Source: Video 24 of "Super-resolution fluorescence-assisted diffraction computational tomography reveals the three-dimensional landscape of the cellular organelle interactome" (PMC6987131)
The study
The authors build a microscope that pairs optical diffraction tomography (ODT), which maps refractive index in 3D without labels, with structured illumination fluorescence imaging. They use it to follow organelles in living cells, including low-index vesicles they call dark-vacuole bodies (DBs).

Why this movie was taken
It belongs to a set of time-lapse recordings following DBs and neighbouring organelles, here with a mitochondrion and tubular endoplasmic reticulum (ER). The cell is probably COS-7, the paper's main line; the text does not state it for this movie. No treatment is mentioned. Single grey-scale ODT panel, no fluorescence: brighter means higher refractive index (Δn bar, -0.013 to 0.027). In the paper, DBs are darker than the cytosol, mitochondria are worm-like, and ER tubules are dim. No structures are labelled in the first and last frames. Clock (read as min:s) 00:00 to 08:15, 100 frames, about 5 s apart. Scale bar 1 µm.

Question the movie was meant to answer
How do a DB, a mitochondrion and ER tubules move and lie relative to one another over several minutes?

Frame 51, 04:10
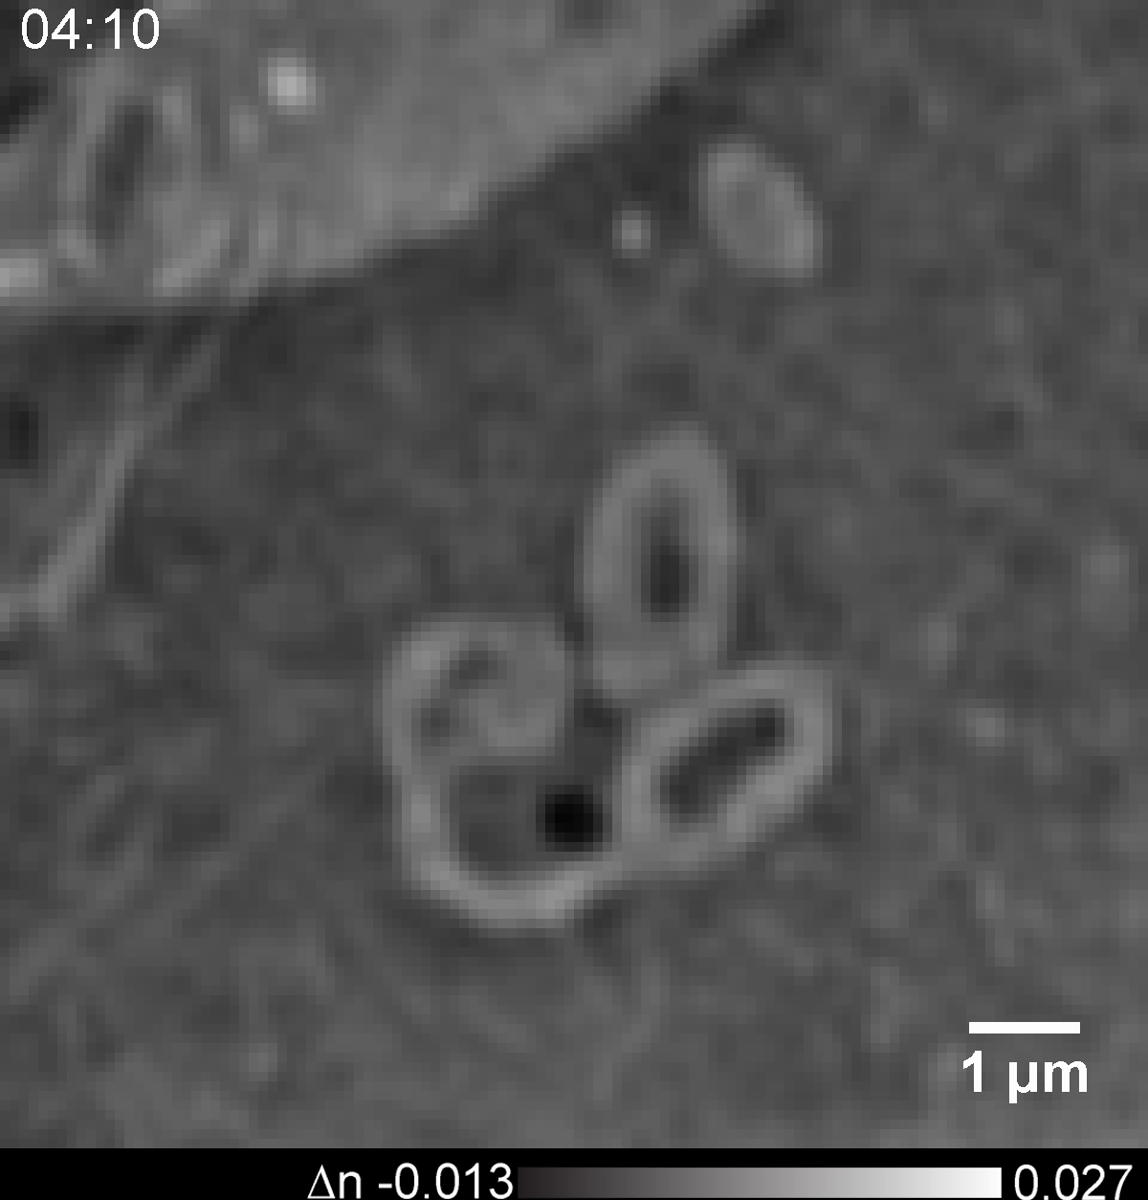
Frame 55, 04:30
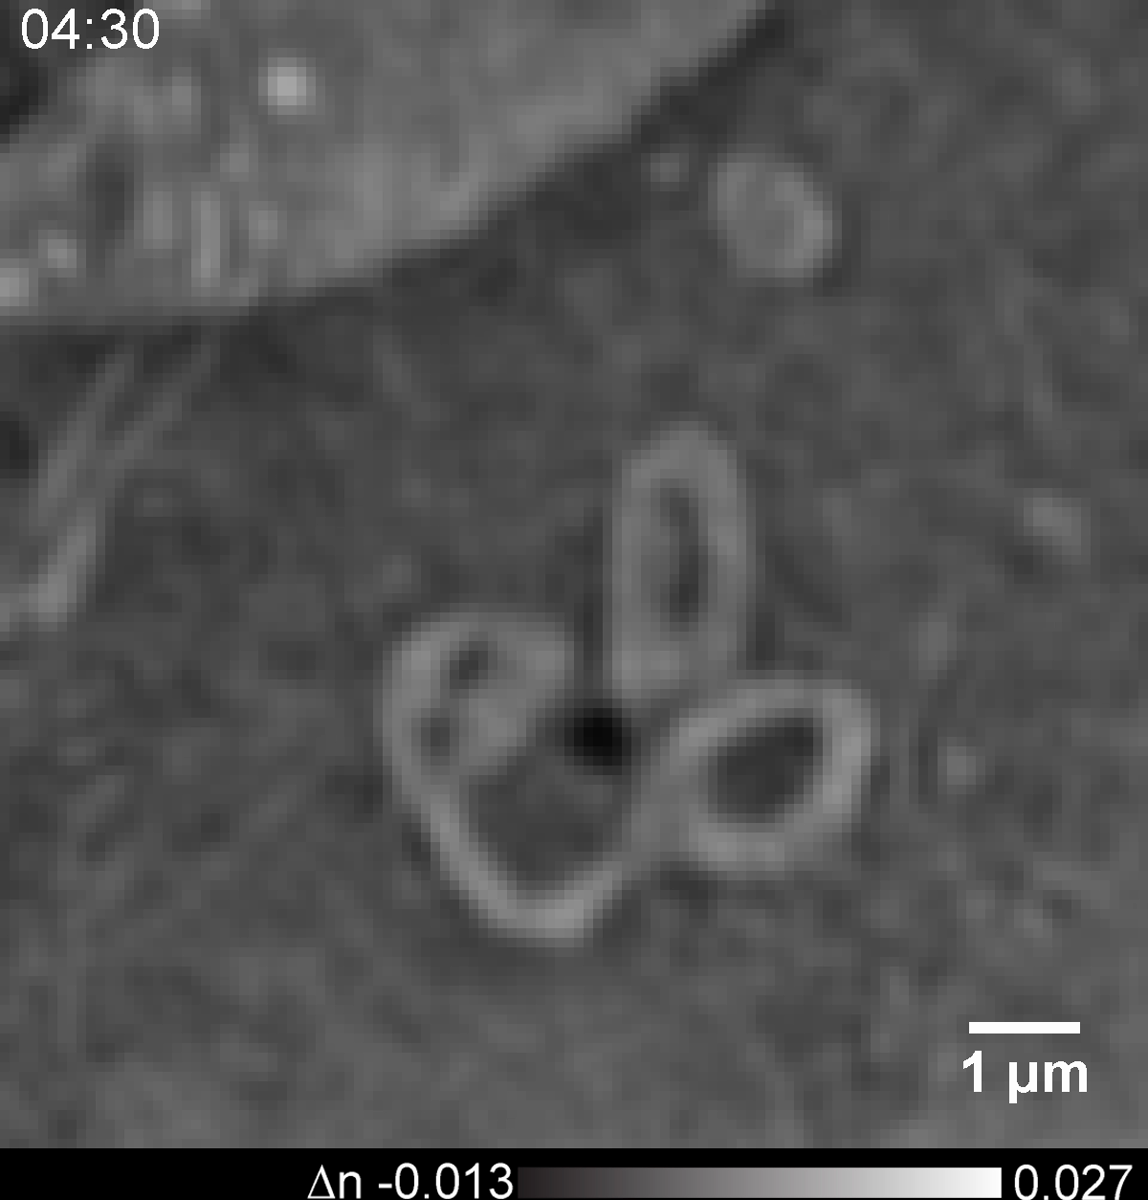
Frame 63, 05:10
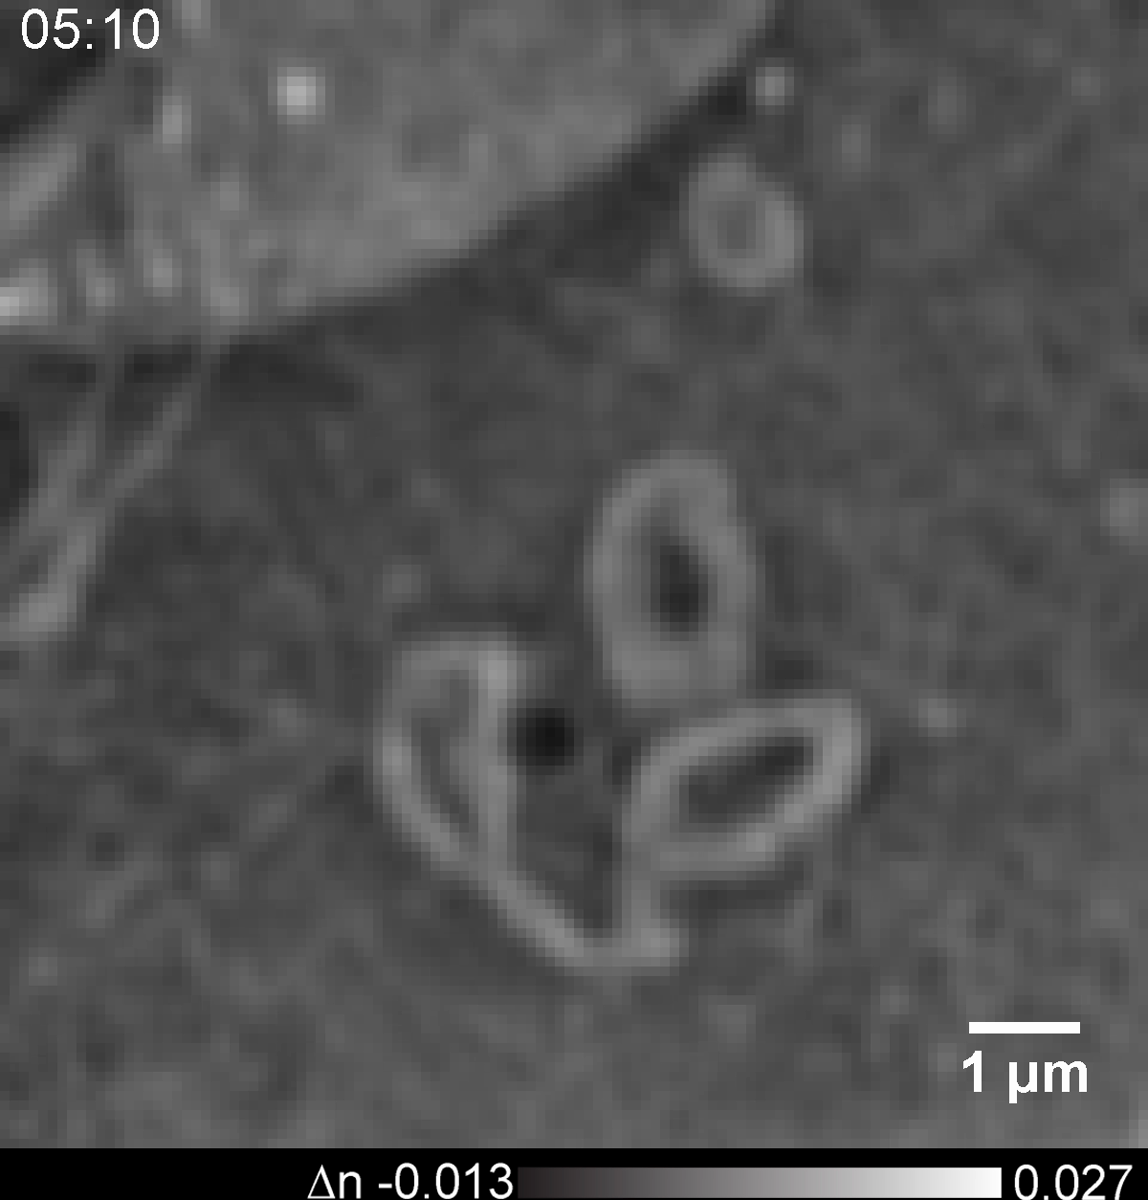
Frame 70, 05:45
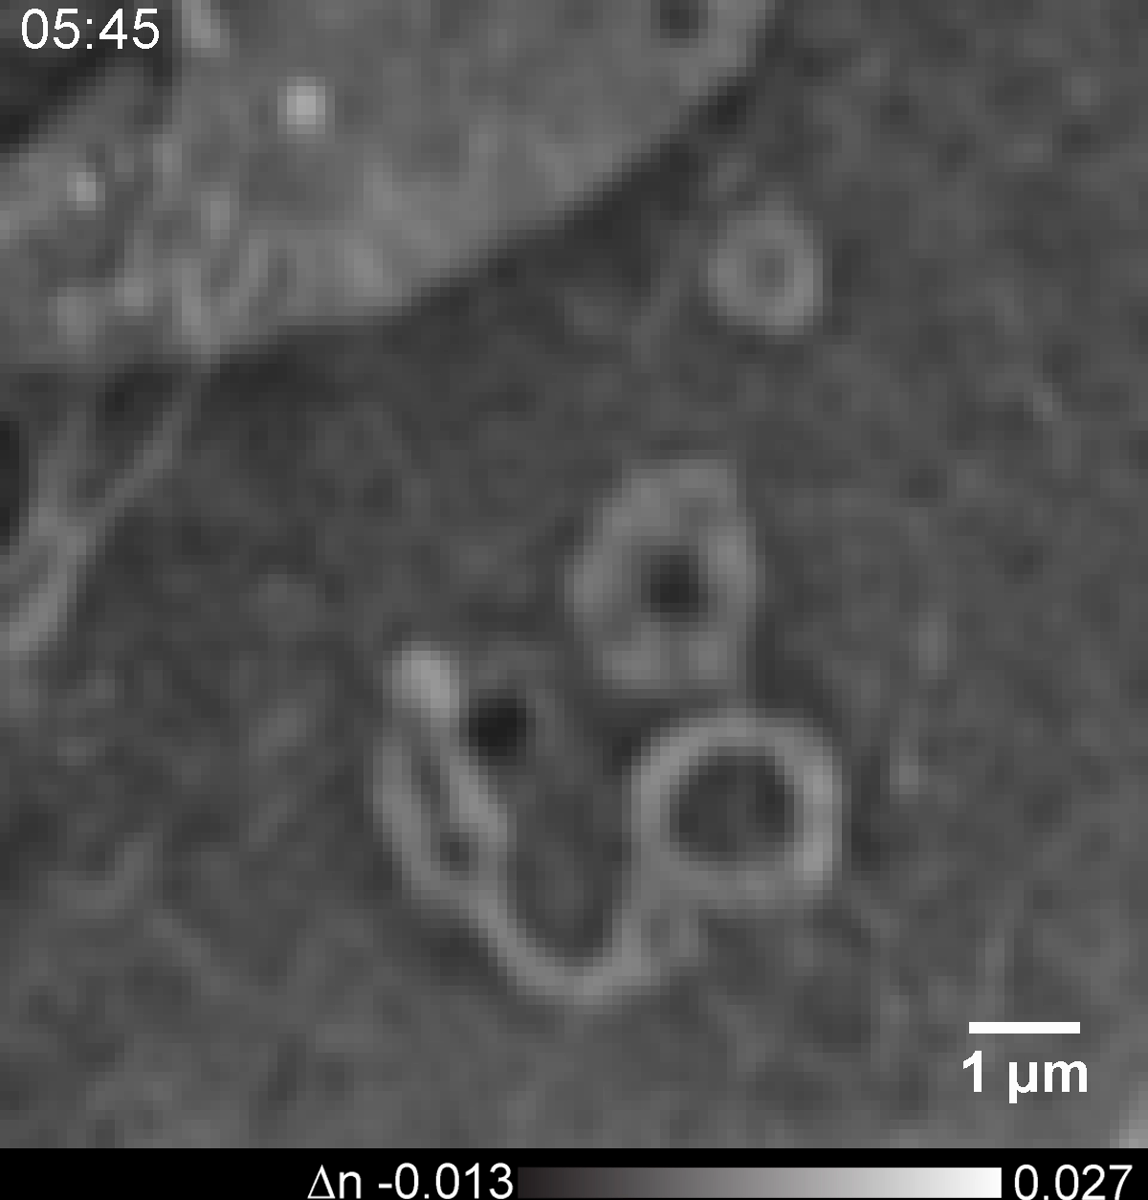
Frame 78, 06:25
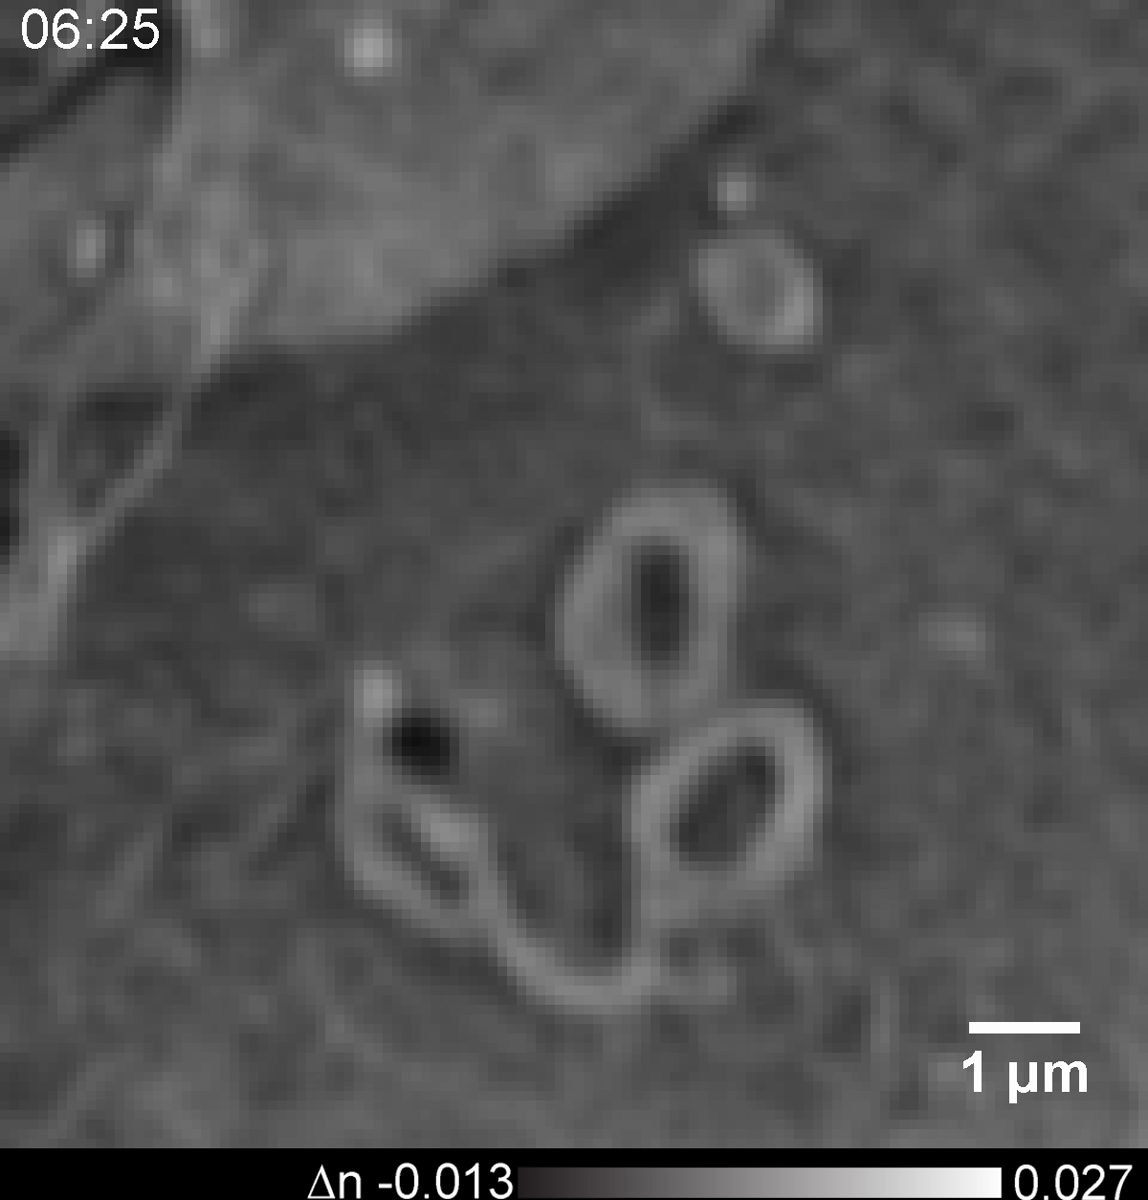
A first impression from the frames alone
A hook appears to become a closed loop: possible end-to-side self-fusion. Seen: at 04:10 this end looks like a hook with a free inturned tip. By 05:10 the inner side reaches the outer arm, and from about 05:25 a slot closed at both ends persists to 08:15, even when the loop is stretched at 07:45–08:00. Established: mitochondria can fuse end-to-side and form loops. Inference: a join that holds under stretch is more than chance overlap. The end also looked ring-like at 00:00–00:40, so repeated contact or an older closed loop seen at a tilt are serious alternatives.

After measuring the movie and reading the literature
Mitochondrial end loop was not seen closing
A small loop at one end of a single mitochondrion seems to change from an open hook into a closed ring, but the supposed seam was already bridged in all 18 frames measured around the event, so the movie gives no evidence that the mitochondrion fused with itself.

The decisive test, following the arms in depth or watching a matrix label cross the seam, cannot be run: the movie is one label-free optical plane of one mitochondrion. What can be tested is whether the loop was open at 04:10 and closed later. It was not measurably so.

The change in appearance is real. The end lobe looks like a hook at 04:10, then an open lobe, then a slot. To judge closure I asked how bright the easiest path is from the loop's dark interior to the surrounding cytosol. At the suspected seam the joining ridge stood 13-32 grey levels above cytosol in 18 of 18 frames 45-62, including 17.9 at the hook frame. The whole outline was above cytosol in 100 of 100 frames, while 180 dark patches of plain cytosol never exceeded 0.8. Closure was equal before and after: medians 14.3 and 15.0. Artificial cuts of 0.3-0.4 um at the seam lowered the value to between -1.3 and 5.9, from 14-17, so an open mouth of that size would have shown; 0.1 um cuts often would not.

Several measurements go the other way. In 14 of 100 frames the outline was weak enough for a gap of about 0.2 um: six before the claimed closure (11-15 and 49, near the apex) and eight after (69-70, 81-86). A brief early break near the apex is therefore possible, and the late weak frames mean a join that holds under stretch is not secure either. The seam ridge also brightened from about 18 to 31-32 as the lobe changed shape.

The loop looks ring-like from the first frames, including the 00:00 panel of Fig. 5l. Its apex later becomes a bright cap and stub, which fits a loop turning on edge; tilt is inferred. In Video 14, two mitochondria shift between ring and hook or open C in both directions. A lasting closure was found in 0 of 3 other movies opened.

The paper uses the movie for contact among a dark-vacuole body, ER and a mitochondrion. The nearest paper opened, PMC3486901, already describes tip-to-side fusion, loops and false joins from overlap in depth. Nothing new is left standing. The best reading is a loop that was already formed, or two arms already in contact, changing shape; which of the two, and what moved it, remain untested.

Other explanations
1. Arms touch or overlap in depth and never fuse (about 23%). For: weak passes recur before and after (6 and 8 frames); crossing-like figure-eight in frames 3-5; point-spread function elongated in depth. Against: the slot stays recognisable for 3 min of motion.
2. End-to-side self-fusion at 04:10-05:10 (about 4%). For: clearer slot and stronger join ridge afterwards; contact followed by fusion is invisible below about 0.1-0.2 um. Against: seam bridged in 18 of 18 frames; eight weak frames after.
3. A real break near the apex in frames 11-15 that resealed by about frame 16 (about 3%). For: escape 2-6 in 5 of 5 frames. Against: +23 at frame 9 and +17 at frame 16; similar dips recur at 81-86, so defocus or tilt fits as well.
4. Flattened or perforated sheet instead of a bent tubule: not separable from the best explanation here.
5. Splice or brightness artefact: excluded; focus change is not excluded and may contribute to the dips.

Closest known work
Nearest opened: PMC3486901, fusion/fission network model in which tip-to-side fusion dominates branching, separate loops are a predicted segment type, and some apparent joins are false positives from overlay along the optical axis. It covers both the proposed event and its confound; it differs in being modelling plus fluorescence.
PMC5762872 (opened): argues many apparent rings after CCCP are indented spheroids, and cites Long 2015 for self-fusion rings; differs in uncoupled cells and 3D CLEM.
PMC10624822 (opened only by word search, no match): donut mitochondria in C. elegans; not a test.
Long 2015, Liu 2011 and Ahmad 2013 could not be reached.
PMC6987131: source; shows the loop, makes no fusion claim in the passages read.
Left as new: nothing established.

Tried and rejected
1) Overall closure rising across 04:10-05:10: no. 2) Gap at the seam in frames 45-62: 0 of 18. 3) Result created by my basin filter: no, 0 of 100 at or below zero without it. 4) Result created by smoothing: same at sigma 2 and 5 px. 5) Measure blind to gaps: no for 0.3-0.4 um cuts, usually not for 0.2 um, yes for 0.1 um. 6) Splices or brightness steps: none. 7) Video 14 as lasting closure: it re-opens. Not run: depth check, no stack supplied.

